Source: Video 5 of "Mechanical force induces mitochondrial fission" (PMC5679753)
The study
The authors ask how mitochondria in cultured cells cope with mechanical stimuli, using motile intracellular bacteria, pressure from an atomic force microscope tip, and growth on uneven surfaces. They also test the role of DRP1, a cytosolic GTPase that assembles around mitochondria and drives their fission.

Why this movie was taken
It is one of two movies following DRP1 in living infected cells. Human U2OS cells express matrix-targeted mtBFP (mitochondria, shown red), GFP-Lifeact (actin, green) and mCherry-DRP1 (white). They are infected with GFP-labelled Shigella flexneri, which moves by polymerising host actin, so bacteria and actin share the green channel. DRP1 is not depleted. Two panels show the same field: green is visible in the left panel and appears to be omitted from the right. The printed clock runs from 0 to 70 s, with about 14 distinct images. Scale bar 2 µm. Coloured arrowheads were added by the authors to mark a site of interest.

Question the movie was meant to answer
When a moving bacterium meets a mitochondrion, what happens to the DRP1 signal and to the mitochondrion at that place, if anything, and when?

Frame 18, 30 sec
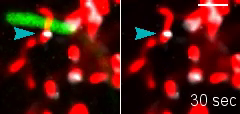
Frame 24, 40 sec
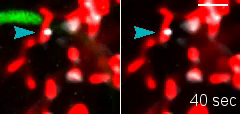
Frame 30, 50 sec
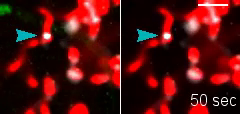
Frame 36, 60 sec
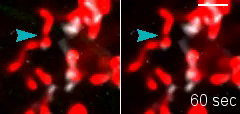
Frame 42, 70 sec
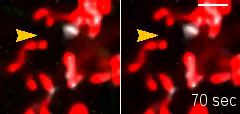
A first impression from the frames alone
DRP1 assembly and constriction continue after the bacterium has gone. Frames: at 40 s the rod is clear of the arm but the focus persists on one flank. At 50 s it sits across the tubule, at 60 s a narrow neck is exposed and at 70 s the parts are separate. Inference: a brief deformation may leave a lasting state (committed oligomer, retained bend, residual tension or remnant actin) that completes fission without continued force. A single event cannot exclude a division that would have happened anyway.

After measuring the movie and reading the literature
Mitochondrion splits after the bacterium has moved on
In this one event a mitochondrion crossed by a moving bacterium gathers a bright spot of the division protein DRP1 while the bacterium is still there, and visibly narrows and comes apart 20-30 seconds after the bacterium is clear, an order the source paper already describes; whether the bacterium caused the division is not tested here.

The tests that would decide the interpretation cannot be run on this movie: it has no controlled removal of force, no rate for untouched DRP1-positive segments and no outer-membrane marker. What can be checked is the order of events at one site.

A Shigella rod crosses one arm of a mitochondrion that already carries faint DRP1, and the arm later divides. There are eight real images, 10 s apart, without drift. The rod lies on the arm at 20 and 30 s, is 0.66 um from the DRP1 focus at 40 s and 1.9 um at 50 s. Green at the site reaches background by 50-60 s. DRP1 is a compact, saturated focus by 30 s, while the rod is still there, and flat to 50 s. At 60 s it has left the neck and the tubule is 4 px wide; at 70 s there is a gap. So visible narrowing and separation follow departure, but continued DRP1 assembly is not seen. Scission may already have happened by 60 s.

Fission after the bright rod has left is seen at 7 of 8 timed, author-chosen sites in three movies: this one, 2 of 2 in Video 4 and 4 of 5 in Video 2 by eye. The exception splits with the rod present. A departed bacterium is not the same as absent actin: green is at background before fission in 2 of 3 DRP1 events, but in Video 4 example 1 a tail is still there. In that event the bright focus appears only after the bright rod has passed; in the other two it forms during contact.

Ordinary DRP1 kinetics explain this best. In U2OS cells with no bacterium, puncta wait 76 +/- 40 s before fission and contract just beforehand, so no special lasting state is needed. Coincidence and hidden tension remain open. The low yield of DRP1 puncta (6.3% in 10 min) makes coincidence less likely; the reported recovery of 50 of 50 DRP1-null tubules says deformation alone is not enough.

I looked for a spring-back before the final narrowing. It is marginal here (1-2 px), partial in Video 4 example 1, where thinning resumed before the DRP1 burst, and not apparent in Video 2 Example 4. I do not rely on it.

The paper already states that foci form where bacteria had crossed, that fission follows and that the delay varies; Fig. 1D shows it. Its AFM tip stays down until after fission in controls. Later work found that brief pulling raises fission, less than sustained pulling. What remains new is only the measured interval. Low interest.

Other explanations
Probabilities overlap where stated.

1. Coincidence: a loaded site that would have divided anyway, about 0.15 for the main event. FOR: diffuse DRP1 before contact. AGAINST: only 6.3% of bright puncta divided in 10 min; condensation coincides with contact; 2 of 2 Video 4 events also follow contact, though authors chose them. In this field two other DRP1 patches persist 70 s without an evident split, but one was grazed by the rod and two give no rate.

2. Residual force (tail, tension, displaced structures), about 0.25 as a contributor. FOR: green 11.8 at 40 s; arm recoil leaving a gap over rows 26-38; tail persists in Video 4 example 1. AGAINST: green at background before fission in 2 of 3 DRP1 events. Tension is not visible.

3. Lasting state beyond normal DRP1 kinetics (curvature, MFF, committed oligomer), about 0.1. The paper reports MFF on constricted tubules in DRP1-depleted cells. Not labelled here and not separable from lag.

4. Display artefact, <0.05 for the timing: no drift, no reordered repeats. DRP1 loss at 60 s could be movement out of plane or to the lower tip.

5. Scission already done by 60 s, neck is blur: about 0.3, compatible with the best account. The 4 px (0.27 um) neck is near the resolution limit and the one-sided DRP1 remnant matches Ji et al.. Still after the rod had cleared the arm.

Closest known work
Nearest: PMC5679753 (source, opened): same event, same order of crossing, DRP1 focus, later fission, variable delay. Left over: only the measured interval after departure.

PMC10998583 (PNAS 2024, opened): optogenetic pulling. A transient 200 ms light pulse and a sustained stimulus both raise fission; sustained is much more efficient and many tubules retract after the transient one. Needs DRP1 and MFF. Nearest to the reader's proposed graded poke. Differs: pulling and not crossing; how fast force decays after the pulse was not in the passages I read.

PMC4755738 (Ji 2015, opened): spontaneous fission in U2OS, lag 76.0 +/- 40.3 s, 6.3% of bright puncta productive, contraction just before fission, DRP1 on one or both new ends. Differs: no poke.

Seen as search results only: PMC13364638 (oligomers stall at preconstricted sites), PMC5472732 (inner-compartment constriction primes division).

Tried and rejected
- Matrix width at the focus, 30-50 s: white DRP1 and red both clip at 255.
- First DRP1 read-out of Video 4 example 1: contaminated by the arrowhead (constant 141); redone masked. Values of 129-133 at 90-100 s there are arrowhead edge, unused.
- Claim that the pinch fully relaxes before DRP1 re-narrows it: withdrawn to a weak case after rechecking.
- 'DRP1 leaves before the gap' as a rule: 2 of 3 DRP1 events; in Video 4 example 2 loss and marked fission are the same frame. May be sampling.
- Drift or splicing: rejected.
- Second dim spot in the upper arm at 70 s without a focus (row 16 ridge maximum 180): one frame, not interpreted.
- Division rate of untouched DRP1-positive segments: too few, too short.
- Literature searches: nearest on brief force is PNAS 2024.

